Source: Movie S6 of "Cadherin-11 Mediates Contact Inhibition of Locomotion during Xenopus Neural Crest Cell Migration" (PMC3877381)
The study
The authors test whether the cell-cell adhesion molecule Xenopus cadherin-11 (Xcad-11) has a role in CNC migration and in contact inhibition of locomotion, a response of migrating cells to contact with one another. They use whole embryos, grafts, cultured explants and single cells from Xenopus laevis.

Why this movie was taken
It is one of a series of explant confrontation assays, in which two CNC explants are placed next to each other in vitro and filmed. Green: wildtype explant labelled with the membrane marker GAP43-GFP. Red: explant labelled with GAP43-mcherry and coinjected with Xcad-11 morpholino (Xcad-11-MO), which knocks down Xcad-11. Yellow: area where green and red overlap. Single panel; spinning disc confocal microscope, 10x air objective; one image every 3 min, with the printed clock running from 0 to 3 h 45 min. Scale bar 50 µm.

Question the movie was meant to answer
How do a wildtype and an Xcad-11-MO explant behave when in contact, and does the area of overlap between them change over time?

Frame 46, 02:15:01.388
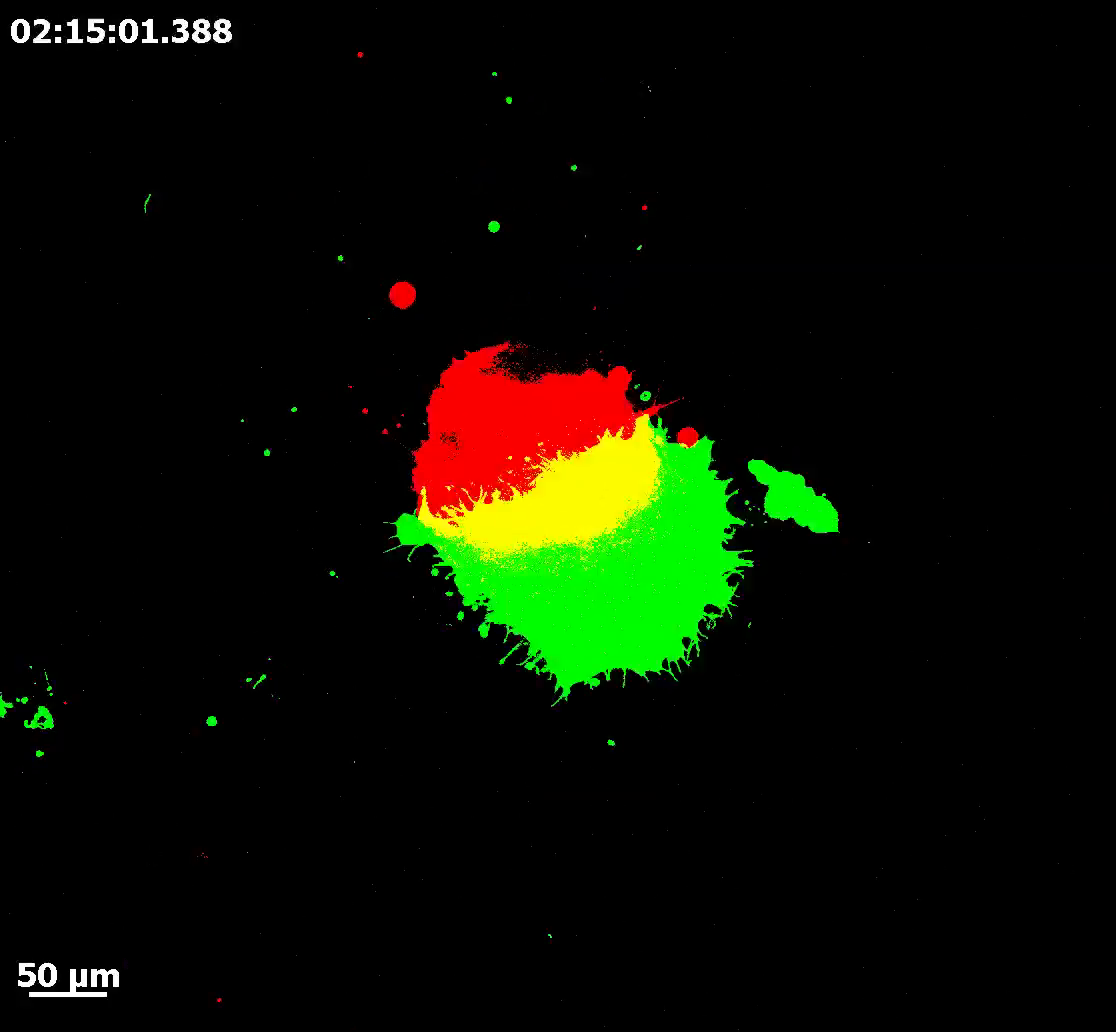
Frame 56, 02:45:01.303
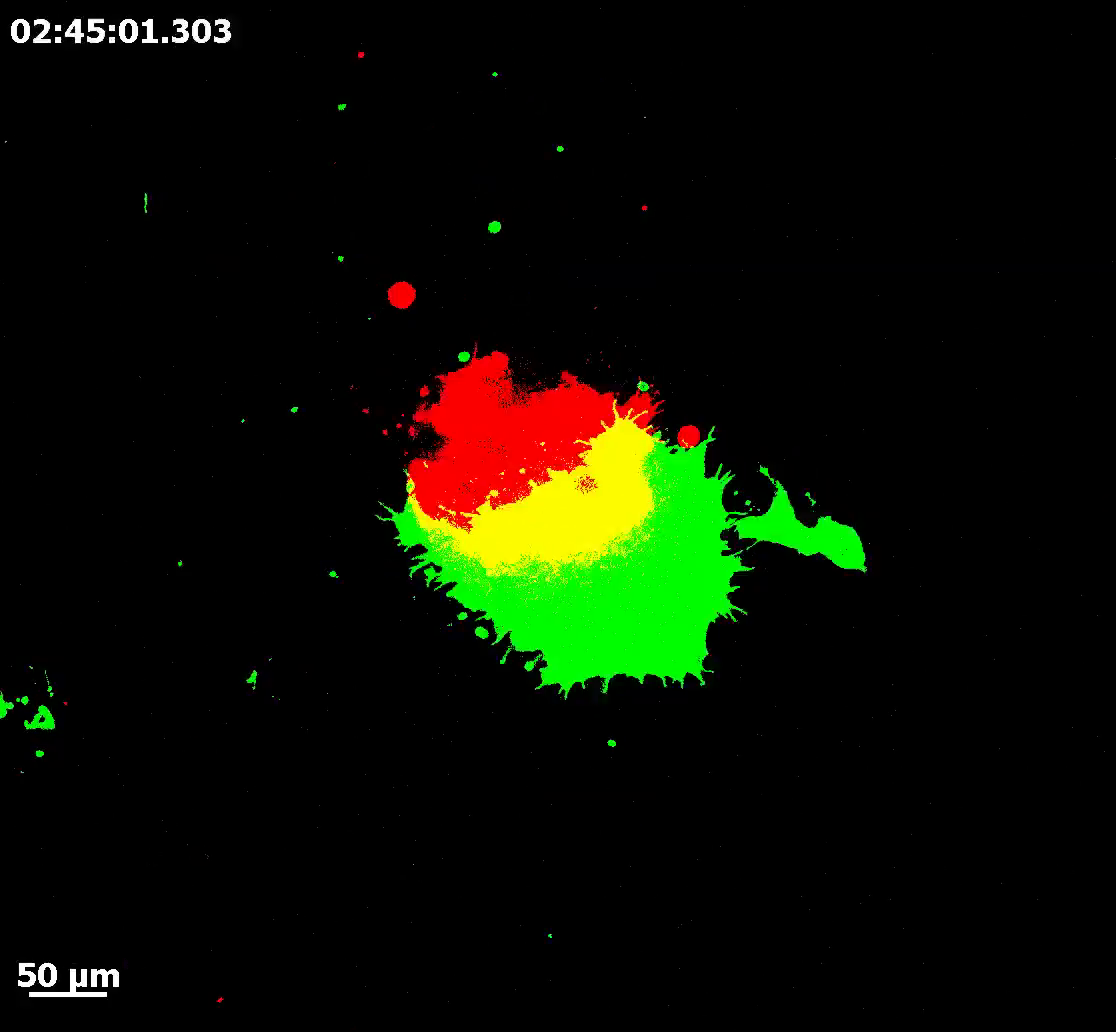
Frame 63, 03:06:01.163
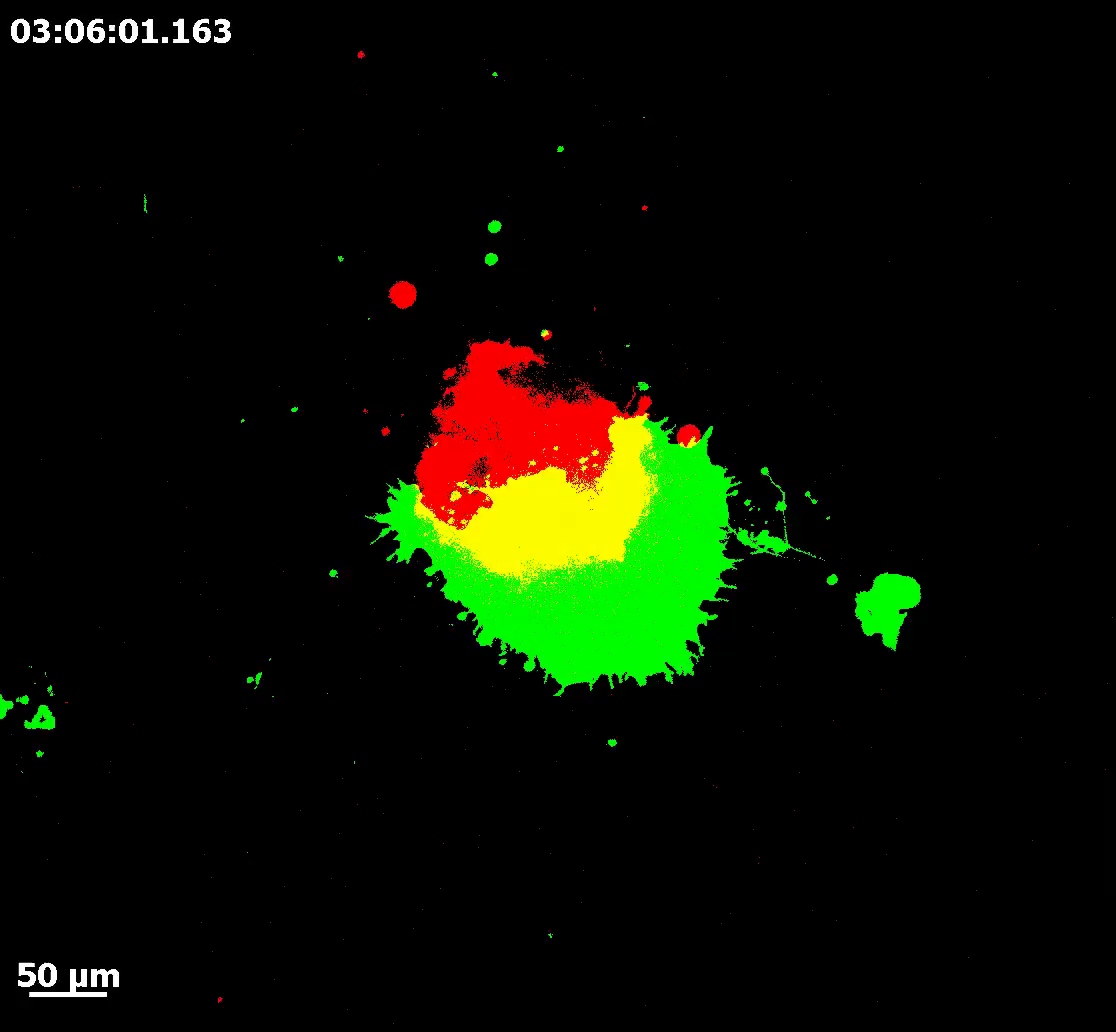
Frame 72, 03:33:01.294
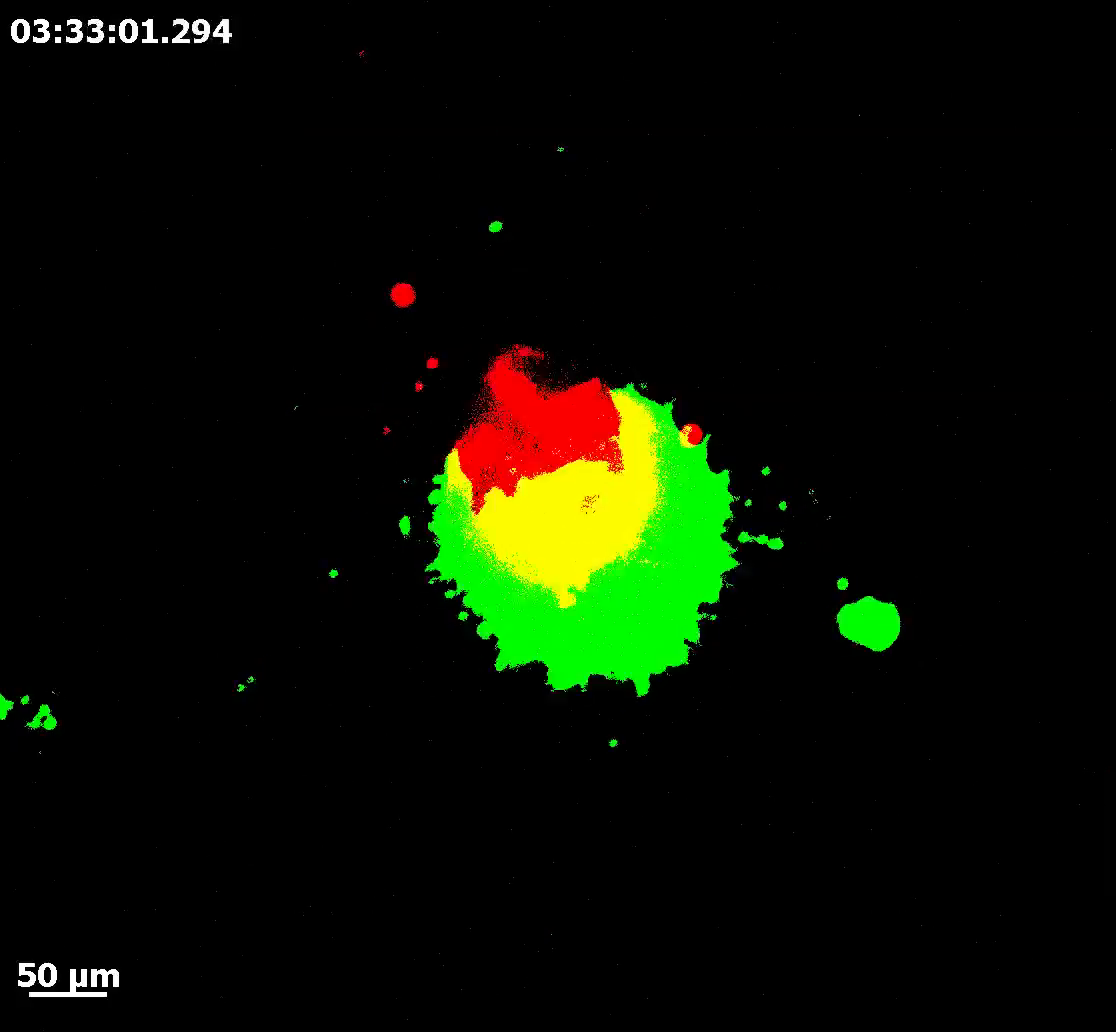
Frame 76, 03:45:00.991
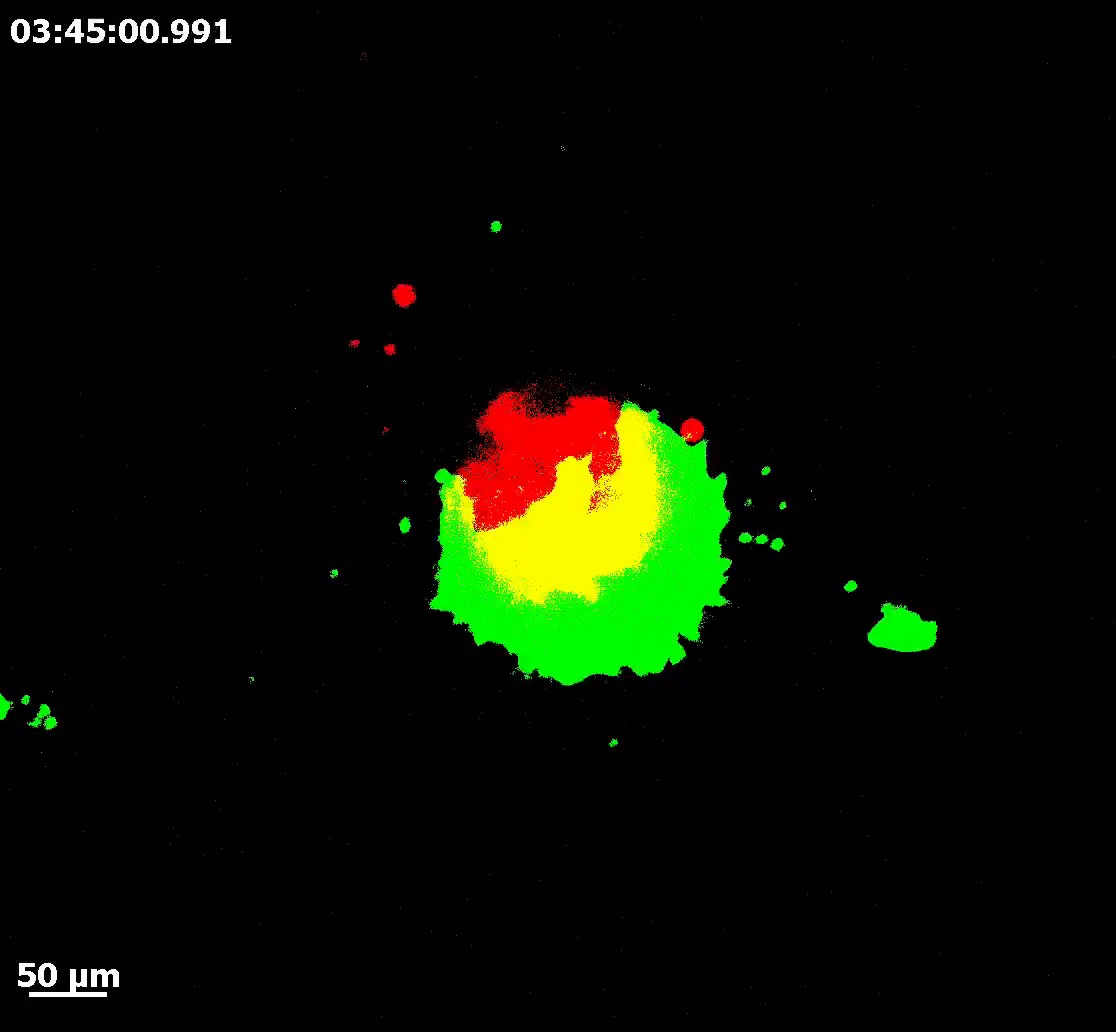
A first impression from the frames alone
Wildtype cells spread around both morphant flanks while the pair rounds up, resembling tissue engulfment. Seen: the wildtype explant changes from a neighbour into a cup with an arm along each morphant side, and the combined outline becomes nearly circular. Established: in tissue-sorting experiments, the population with lower tension or cohesion tends to envelop the other. Inference: Xcad-11 loss may have altered relative surface tension or substrate adhesion, so that the pair behaves like two wetting tissues. This would be a different mechanism from lost repulsion, and it is unexpected if cadherin loss simply makes the morphant mass less cohesive.

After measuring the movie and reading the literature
Morphant explant shifts into mostly stationary wildtype neighbour
In one filmed pair, normal neural crest seems to wrap a cadherin-11-depleted clump, but mostly the clump shifts about 70 micrometres into a neighbour whose front barely advances, and the last wrapping coincides with an unexplained loss of small specks from the picture.

Untested first: there is no z-stack, no second morphant pair, no tension measurement, and no test that a focus or signal change can make the extra wrapping. Everything here is one pair.

The first reader saw wildtype neural crest put arms round both flanks of an Xcad-11-depleted explant while the pair rounded up, and proposed tissue wetting. The shape is there: the green-bordered part of the red outline grows from 92° to 236° and the aspect ratio falls from 1.75 to 1.04 [16, 24]. Over half of both changes comes before the reader's window.

The movement is mostly not the one described. Against fixed debris [17], the morphant centroid shifts 69 µm and its lower edge 70 µm into the green area while its far edge retracts [24]. The green base moves under 5 µm, and its central front stays or recedes [24, 30]. Wildtype tissue does move in part: the right flank advances 17-30 µm, and the left edge spreads about 49 µm sideways and then mostly returns [30]. As one disc slides over another, more of its rim is bordered by the other: discs of the measured sizes and spacing give 82° rising to 182°, 69% of the increase [24]. The channels are almost binary [1], so stacking order cannot be read.

What remains favours neither side cleanly. Enclosure above the disc model is sustained at 20-38° from frame 11 to 61 and reaches 46-66° afterwards. Only 3 of 18 sampled frames elsewhere reach 32°, one in wildtype S5 and two in rescue S8; 0 of 5 movies reach the final enclosure [24]. So arms beyond simple overlap are probable late on. But in that interval 9 of 10 fixed specks in both colours shrink or vanish [30], the fringe of spikes falls, and a single lone green cell rounds up [15, 18]. Cell retraction and an imaging change cannot be separated, and one bead that stays argues against simple signal loss.

The simplest reading, about 60%, is a poorly attached morphant mass moving or being drawn over or under its neighbour. This agrees with the authors' remark that morphants may have failed to escape [25] and with later work showing Xcad-11 morphant crest rounds up and loses fibronectin adhesion [31]; neither tests this explant. Envelopment by the more adhesive tissue would be opposite to the ES-cell case [27, abstract].

The cup is printed in Fig 3B, whose Δt panel resembles frames 67-69 [36, 37]; overlap is plotted, by area only [20, 21]. What is left is a caution for this pair: overlap area alone cannot tell invasion from passive stacking. Z-stacks of several morphant pairs, scored for which explant moves, would settle it.

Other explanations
1) Genuine wetting/engulfment from a surface-tension difference (about 20%). For: enclosure 46-66° above the disc null at f66-76, sustained smaller excess earlier, right flank advance, final rounding [24, 30]. Against: green central front recedes or stays, left tip has no net advance; comparable excess to f61 occurs, briefly, in rescue S8 (38-42°) and wildtype S5 (32°) [24]. Tension not measurable here.
2) Lost contact inhibition with red actively invading, as the paper says (about 30% as a contributor; can coexist). For: overlap rises steadily from f1 [1]; dn-Xcad-11 explants, which make protrusions, also overlap (OI 29.2%) [25]. Against as sole cause: morphants are said to lack protrusions [25], and the far red edge retracts (y276→392) [24].
3) Late global retraction or detachment (about 35% as a contributor to f63-76 only). For: lone cell rounding, fewer spikes, smaller area [15, 18]. Against: one cell only, partly re-spreading by f74-76 [18]; the trend begins at f1.
4) Focus, bleaching or display change exaggerating f63-76 (about 40% as a contributor). For: 9 of 10 specks lost in both colours [30]. Against: one bead and the large clumps persist [17, 30]; not shown that such a change raises enclosure.
5) Whole-field drift: rejected, specks stay in place [17]. Thresholding alone cannot give a 69 µm displacement.

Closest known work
Nearest: PMC3877381 (source, opened [19, 25]): same pair, the cup is printed, overlap quantified, non-protrusive blebbing morphants and 'failed to escape' stated. Left as new: only that in this one pair the morphant supplies most of the displacement, and the shape is largely what overlapping discs give.
PMC4786774 (opened [31]): Xcad-11 morphant crest rounds, blebs, fails to spread and loses adhesion to fibronectin. Same knockdown and substrate; no confrontation in the passages read.
PMC5536867 (opened [32]): PDGFRα-MO crest explants overlap in the same assay; different gene.
PMC4552721 (opened [33]): premigratory or E-cadherin-expressing crest explants intermix; no enclosure in the passages read.
PMC3925315 (abstract only [27]): E-cadherin-null ES cells envelop wildtype, so the less adhesive tissue is outside, opposite to the arrangement here.
PMC5537356 (abstract only [27]): in Xenopus ectoderm-mesoderm separation, adhesion or contractility differences matter little compared with repulsion.

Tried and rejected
Whole-field drift (specks fixed) [17]; duplicated frames (none) [17]; speckle count as focus index (flat, so no support for defocus) [17]; reversed-role control: red around green 70-138° in sampled frames, up to 34° above the disc null (S7 f1), so some flanking is ordinary [16, 24]; perimeter circularity (dominated by spikes and debris) [1]; joined bodies elsewhere stay at aspect ratio 1.30 or more in the samples printed for S5, S7, S8 and S10, so final rounding was seen only here [16]. A check was cut off before S10's last sample and S11; enclosure for those is from a check, aspect ratio is not. One of 11 speck positions held no speck and was excluded [30]. My earlier wording that wildtype hardly moves, that earlier excess is no more than in controls, and that the finding is an artefact was too strong and has been narrowed.

